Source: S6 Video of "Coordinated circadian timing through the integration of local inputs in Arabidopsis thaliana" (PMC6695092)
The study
The authors film a clock-gene reporter across whole living seedlings for several days, under different light conditions, cuts, chemical treatments and genotypes, and compare clock timing in the cotyledon, hypocotyl, root and root tip.

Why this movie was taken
It tests light input through a known photoreceptor. The seedling is phyb-9, a null mutant of PHYTOCHROME B, the primary red light photoreceptor, carrying GI::LUC (GIGANTEA promoter driving luciferase). It was grown for 4 days in 12 h light–12 h dark cycles, then imaged under constant red light at 22 °C on a vertical plate. The caption's title says red light, but its text says time after transfer to DD (darkness), probably a slip. Colour shows luminescence, from dark purple (400) to pale yellow (1200, where it saturates). Single panel; 6–8 seedlings shared the original camera field, and the organs are not labelled. One frame per 90 min, from 24 to 144 h after transfer; no printed clock. Scale bar 0.5 mm.

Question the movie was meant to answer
How does GI::LUC luminescence change over time in different parts of a seedling lacking PHYB, and how does its timing compare between them?

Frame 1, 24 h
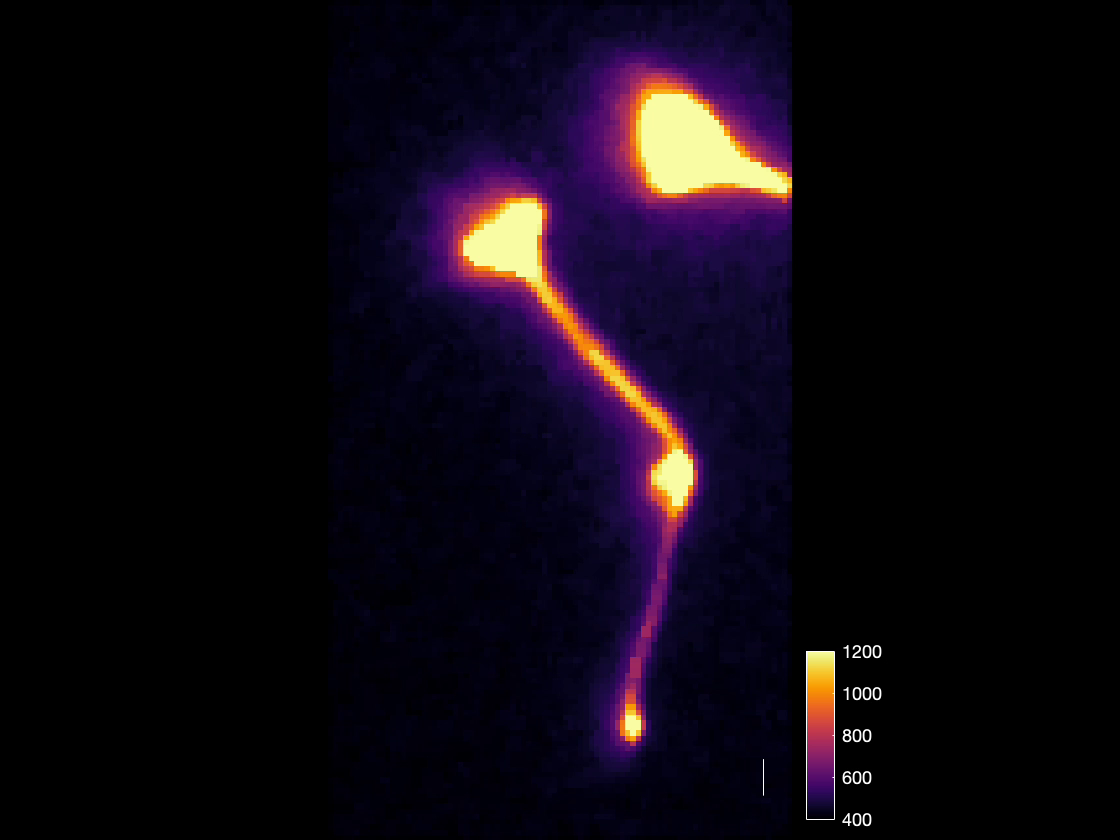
In each cell of this seedling a circadian clock runs as a transcription-translation feedback loop. Morning factors (CCA1/LHY) repress evening genes such as GIGANTEA, so GI normally rises through the day, peaks late in it and falls at night. GI::LUC reports that promoter's activity as light from luciferase. Cells couple only partly, so organs can keep different phases. In wild-type plants, red light acting through phytochrome B helps set clock pace. This phyb-9 seedling lacks that input, though phyA, C, D and E remain. The movie probes whether organ-to-organ timing differences persist without PHYB under constant red light, assuming the caption's "DD" is a slip.

At 24 h, probably near subjective dawn if transfer was at lights-on, the reporter is active throughout the plant, but unevenly. The cotyledons exceed the scale, so their phase cannot be read. The slender hypocotyl below them, roughly 3 mm long and consistent with weak red-light restraint of elongation, glows at an intermediate level. A compact bright region probably marks the hypocotyl–root junction. The root beyond is dim, while its tip, dense with small meristematic cells, is bright. A neighbouring seedling's shoot also saturates. Brightness combines promoter activity with tissue thickness and luciferin supply, so only later rises and falls can reveal phase.

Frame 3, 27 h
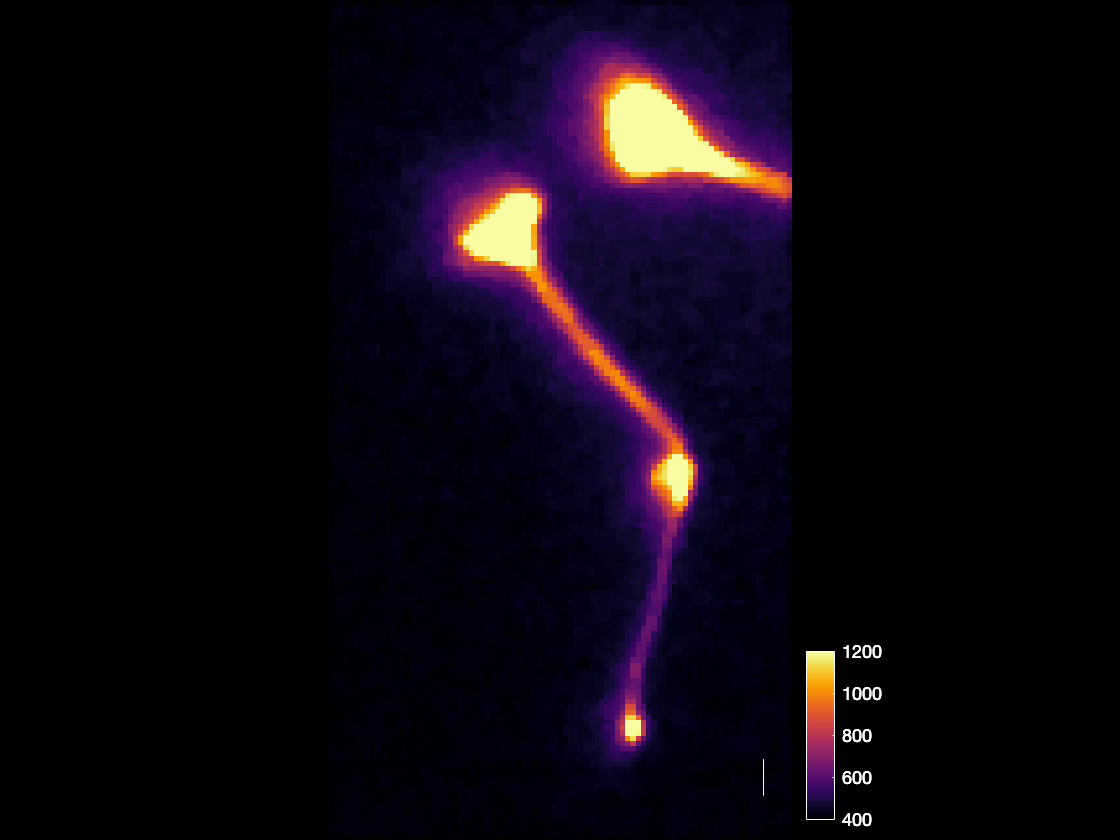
GI promoter output is falling in the hypocotyl and root, so these tissues are probably on the declining side of their cycle, when repressors such as CCA1/LHY and the evening complex hold GI down. Luciferase activity decays quickly after its reaction with luciferin, so lost transcription soon shows as dimming. The hypocotyl drops steadily from about 1050–1100 to 900–1000, the already dim root also fades, and the bright region at the probable hypocotyl–root junction shrinks. The neighbour's hypocotyl dims too, so this is not peculiar to one plant. Falling luciferin supply could contribute; a later rise would argue for the clock.

The root tip stays saturated and shows no comparable loss, which hints at a different phase but could equally be a decline hidden above the scale. The cotyledons remain unreadable for the same reason. The neighbour's shoot advances roughly 0.4 mm, probably by hypocotyl elongation or bending, whereas this seedling's root barely lengthens.

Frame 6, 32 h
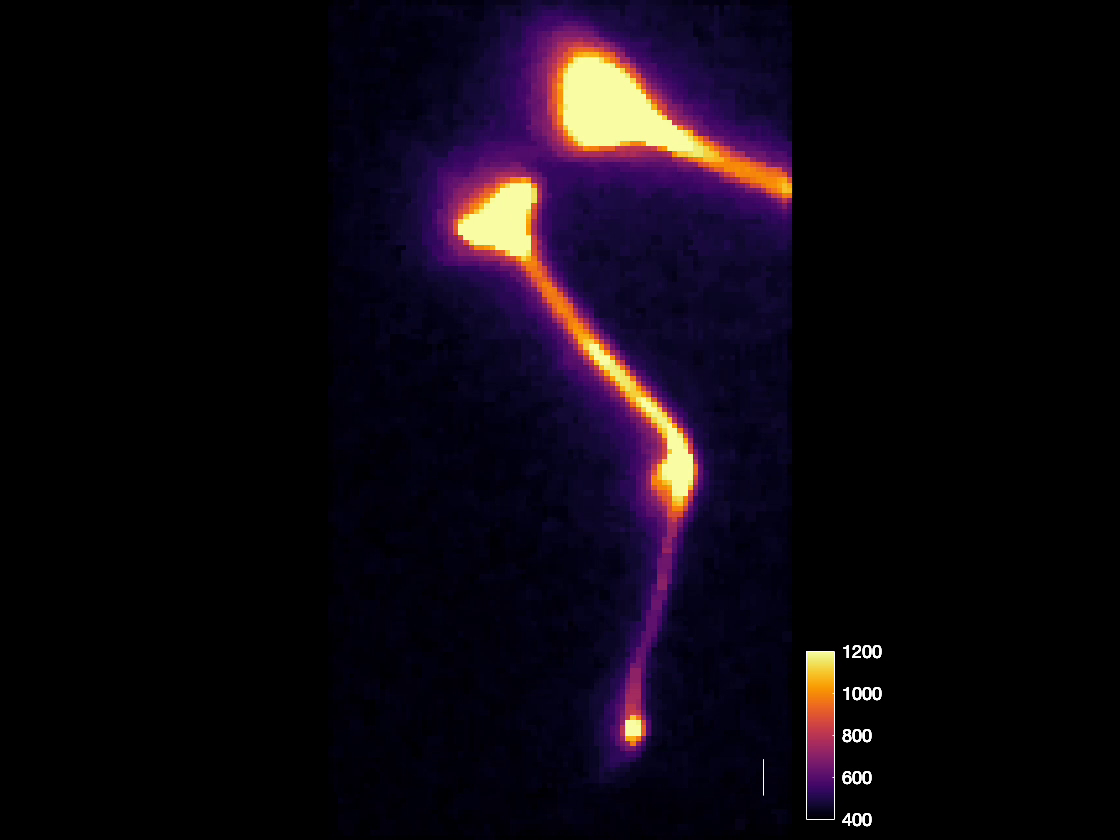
The GI promoter has turned back on in the hypocotyl, so its clock has passed a trough near 27 h and entered a new rising phase. A rebound to higher output argues against luciferin loss as the main cause of the earlier dimming. If transfer was at dawn, the timing fits known GI regulation: CCA1/LHY repression wanes through the morning while activators such as RVE8 take over.

The rise is not uniform. The lower hypocotyl climbs from about 950 at 27 h to near or above 1200 at 32 h, and its saturated zone merges with the probable hypocotyl–root junction. The upper hypocotyl recovers only to about 950–1000. Lower cells may be phase-advanced, or may simply have a larger amplitude; the order of their peaks will tell.

In the root, GI output rises most just behind the tip, to roughly 750–800, while the middle stays near 600–650. The root therefore need not follow a simple shoot-to-root order. The tip and cotyledons remain saturated, so their phases are still hidden.

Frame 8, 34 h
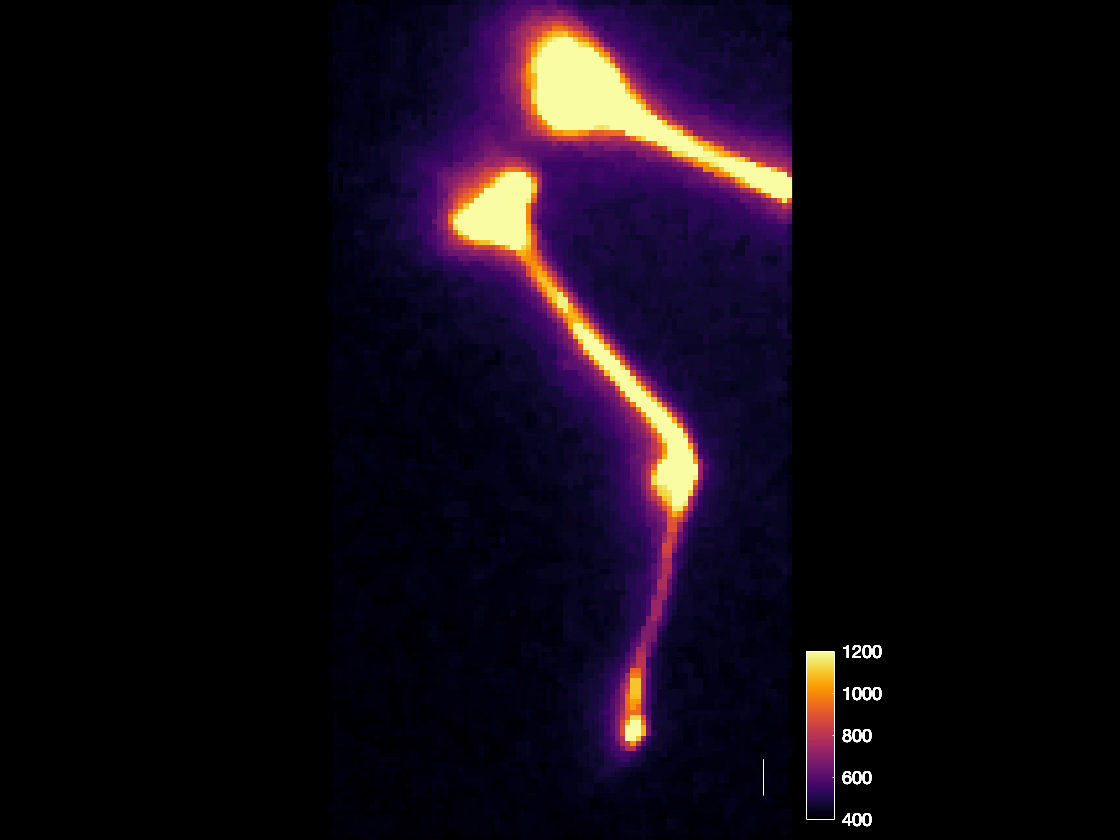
The clocks in the hypocotyl and root are still in the rising half of the GI cycle, about 10 h after subjective dawn if transfer was at lights-on. GI promoter output climbs in every organ that can be read, so no peak has been passed. The neighbour's visible hypocotyl also goes from about 1000 to saturation.

In the hypocotyl, saturation extends toward the cotyledons, while the uppermost part reaches only about 1050–1100. This could be a phase lag moving upward, but a simultaneous rise from a lower baseline would look the same.

The root just behind the tip rises fastest, from about 750 to 1050–1100. The root near the hypocotyl junction reaches about 800 and the middle only about 700. The middle therefore trails both ends, which could reflect later phase, lower amplitude or less tissue. If it is phase, cells near the two ends run ahead, perhaps through differing local periods or cell-to-cell coupling; the order of decline will test this. The cotyledons and extreme tip remain unreadable.

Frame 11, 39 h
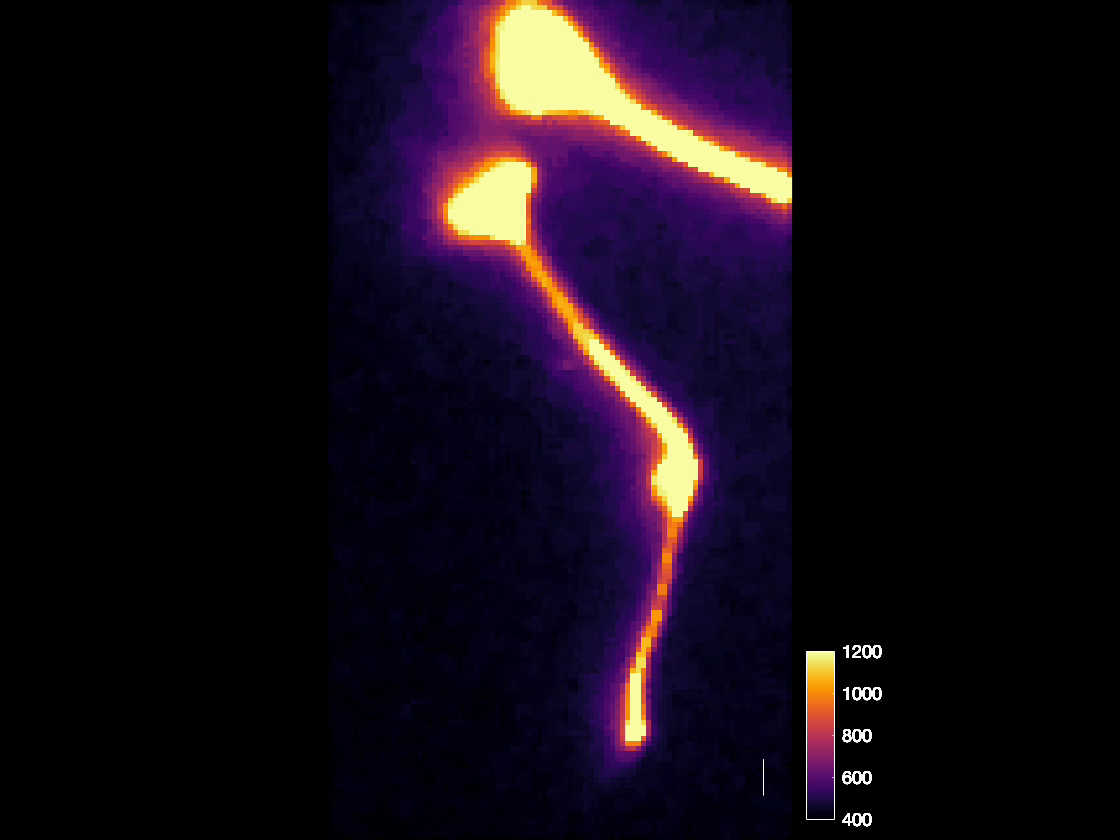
The upper hypocotyl has probably passed its GI peak while the root is still rising, the first sign here of organs in opposite halves of the cycle. Just below the cotyledons, output slips to about 1000–1050 and the saturated zone retreats down the stem. This weakens the earlier idea that upper cells lag the lower hypocotyl, although saturation hides when the lower cells peak. The loss is small, and the hypocotyl lengthens slightly, so diluted reporter in stretching cells could contribute. The neighbour's hypocotyl is still brightening, so the turn is not shared by both plants.

In the root, saturation extends back from the tip. The middle climbs from about 700 to 950–1050, overtaking the segment near the hypocotyl junction, at about 900–950. GI activation therefore advances shootward from the tip, as expected if clocks nearer the tip run ahead. A phase gradient, with or without cell-to-cell coupling, would explain this without movement of cells. Loss of PHYB has not abolished these spatial differences.

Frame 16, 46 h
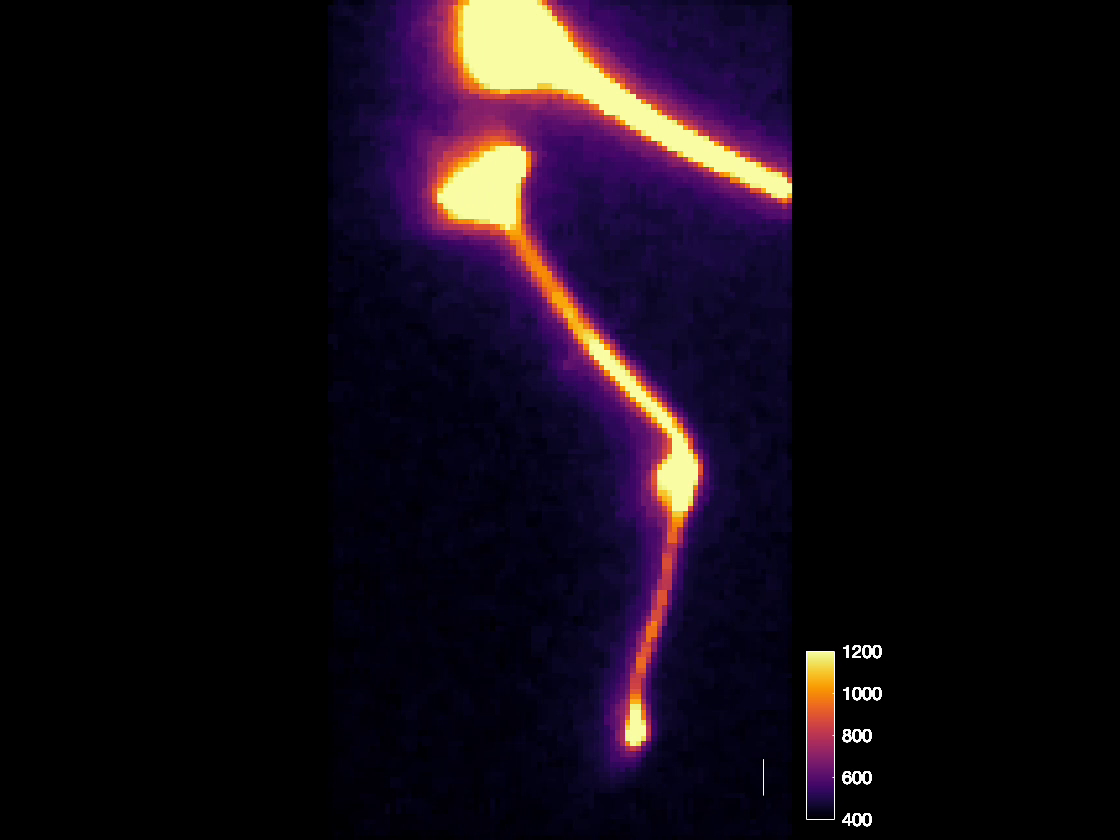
GI promoter output has now turned down in the root, with cells behind the tip turning before those further shootward, which supports the tip-first order seen during the rise. The saturated zone at 39 h shrinks to the tip itself, and the segment behind it falls to about 850–950. The middle rises a little further before fading, and a weak maximum of about 950–1000 now lies shootward of that dimmer segment. Near the junction, output ends at about 850–900. The root barely lengthens, so this shift reflects cells peaking in sequence, not growth carrying bright cells along. Small differences in local period could produce it, with or without coupling between neighbours.

The upper hypocotyl changes little, to about 950–1000, so its decline is shallow. The lower hypocotyl's saturated core narrows, suggesting that output is falling there too. The hypocotyl lengthens by roughly 0.25 mm, so dilution of reporter may contribute. The cotyledons and extreme tip still hide their phase above the scale.

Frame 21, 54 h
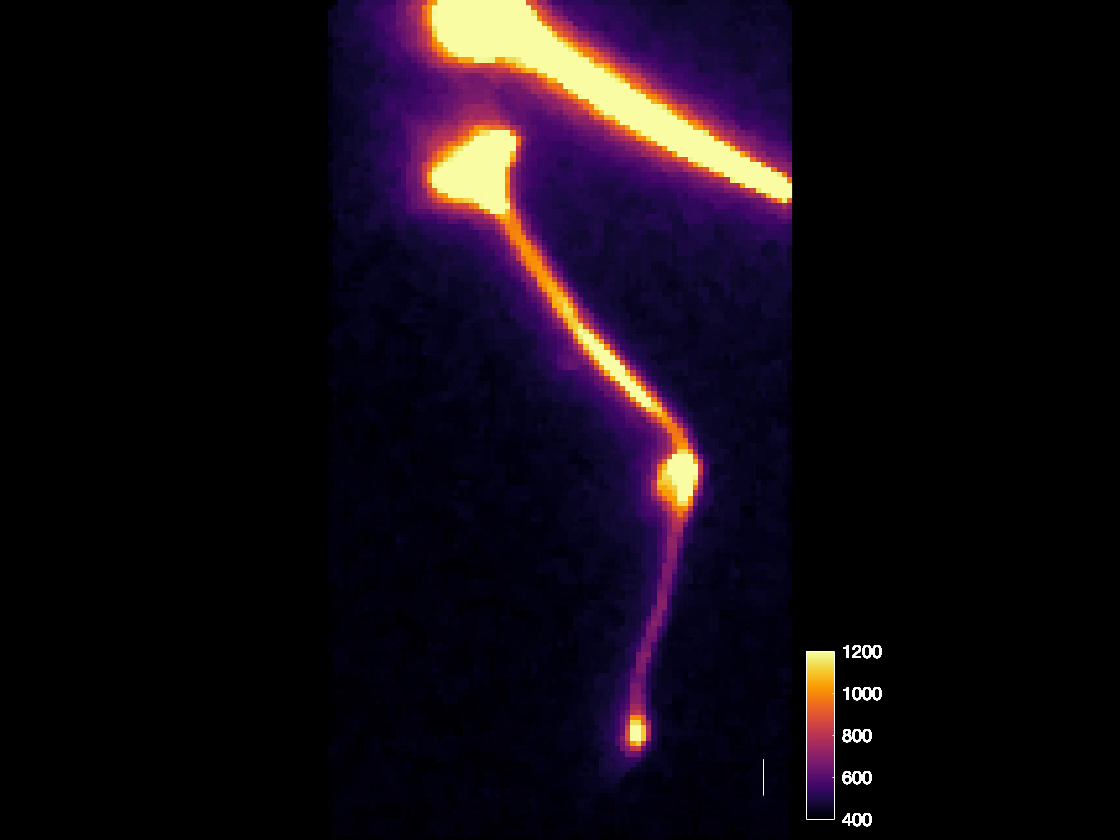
Shoot and root clocks are now in opposite halves of the GI cycle. In the upper hypocotyl, output dips slightly to a shallow trough near 50 h, then recovers to about 1000 by 54 h, roughly a day after its trough near 27 h. The neighbour's hypocotyl also broadens from about 51 h, consistent with renewed activation, although its shoot is moving too.

The root keeps falling. The tip-first decline reaches the middle, which drops from about 950 to 650–700, largely flattening the earlier gradient, and slows near 54 h as if approaching a trough. That would be about 27 h after its previous low, so the root may run with a longer period than the upper hypocotyl. The tip's saturated core shrinks, suggesting that it is declining as well.

The hypocotyl base fades from saturation to about 950–1000 while cells above rise. The two shared a low near 27 h, so the base has fallen several hours behind the upper stem within one cycle, as a slower local clock would make it. Regional timing differences persist without PHYB.

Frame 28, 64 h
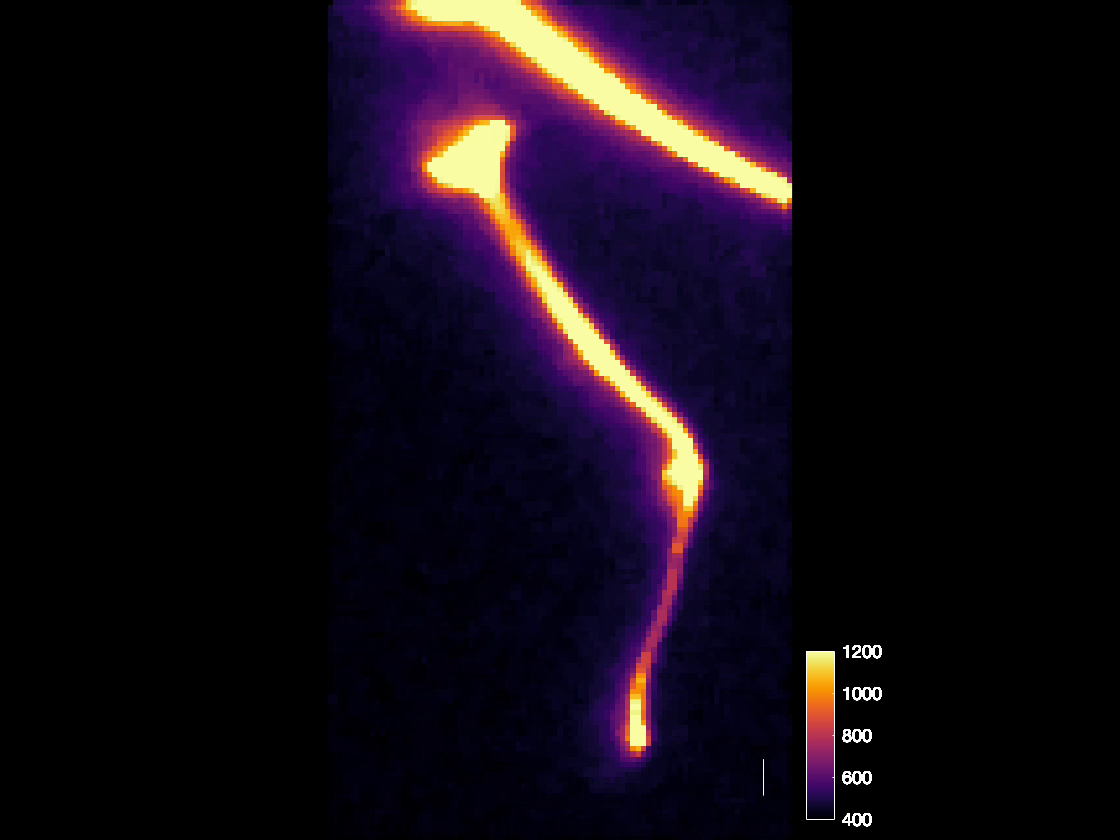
The hypocotyl has gone through its second GI high, and the root has followed several hours later from both ends. In the upper stem the gentle recovery under way at 54 h is interrupted by a jump: between 54 and 55.5 h its light rises by about 40%, against at most about 12% per frame in any other rise there, as the stem bows sideways by roughly 0.06 mm. The base and root do not jump. A sudden change in posture, exposing more tissue or altering contact with the plate, probably adds to GI activation, so the size of this rise cannot be read as promoter output. Its later course is smoother: the upper part is highest near 57–60 h and its saturated zone narrows by 63–64 h, while the base saturates only by about 60 h, supporting a lag at the base.

The root bottoms out at about 56–57 h. Cells just behind the tip then rise first, from roughly 650 to 1000 by 62 h, and saturate by 64 h. Near the junction the root reaches about 850–900, but the middle only about 750. The tip-first order thus repeats in a second cycle without PHYB, with little root growth to explain it. The middle may lie where two phase gradients meet, one from each end, maintained by different local periods and perhaps coupling. The trough interval of about 29 h in the root, against 23 h in the upper hypocotyl before the jump, suggests the root clock runs slower.

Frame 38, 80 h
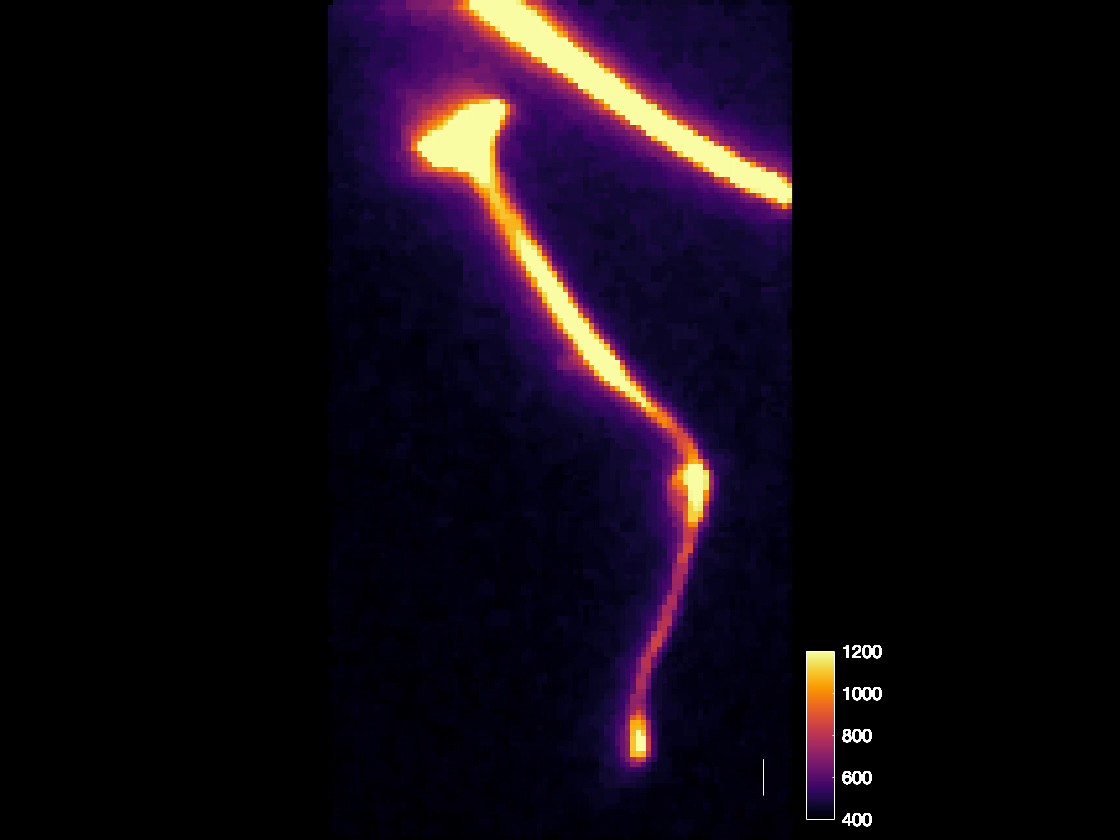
Upper hypocotyl clocks have started a third GI rise while the hypocotyl base and root fall, so opposite phases now coexist within the hypocotyl itself. Just below the cotyledons, output sinks to a shallow trough near 70–73 h, about 1000–1050, then recovers until saturation reaches higher up the stem by 80 h. That low comes roughly 22 h after the previous one, supporting a short period there. The base instead fades from saturation after about 72 h to roughly 850–950, reinforcing its lag. Falling luciferin cannot easily explain opposite changes in one organ.

In the root, the second peak reaches the middle last, now from both ends. Cells behind the tip and cells next to the hypocotyl junction crest near 69 h; the middle peaks around 72–75 h at 850–950 before falling. Cells behind the tip drop to about 750 by 80 h. The middle trails the tip by about 4 h, against about 2 h in the first cycle. Two such waves, one up and one down the root, are known in wild-type seedlings (PMC5988422). The tip's saturated core shrinks, indicating that it declines too. The root lengthens little, so this is again sequential peaking, probably from differing local periods with or without coupling, and it persists without PHYB.

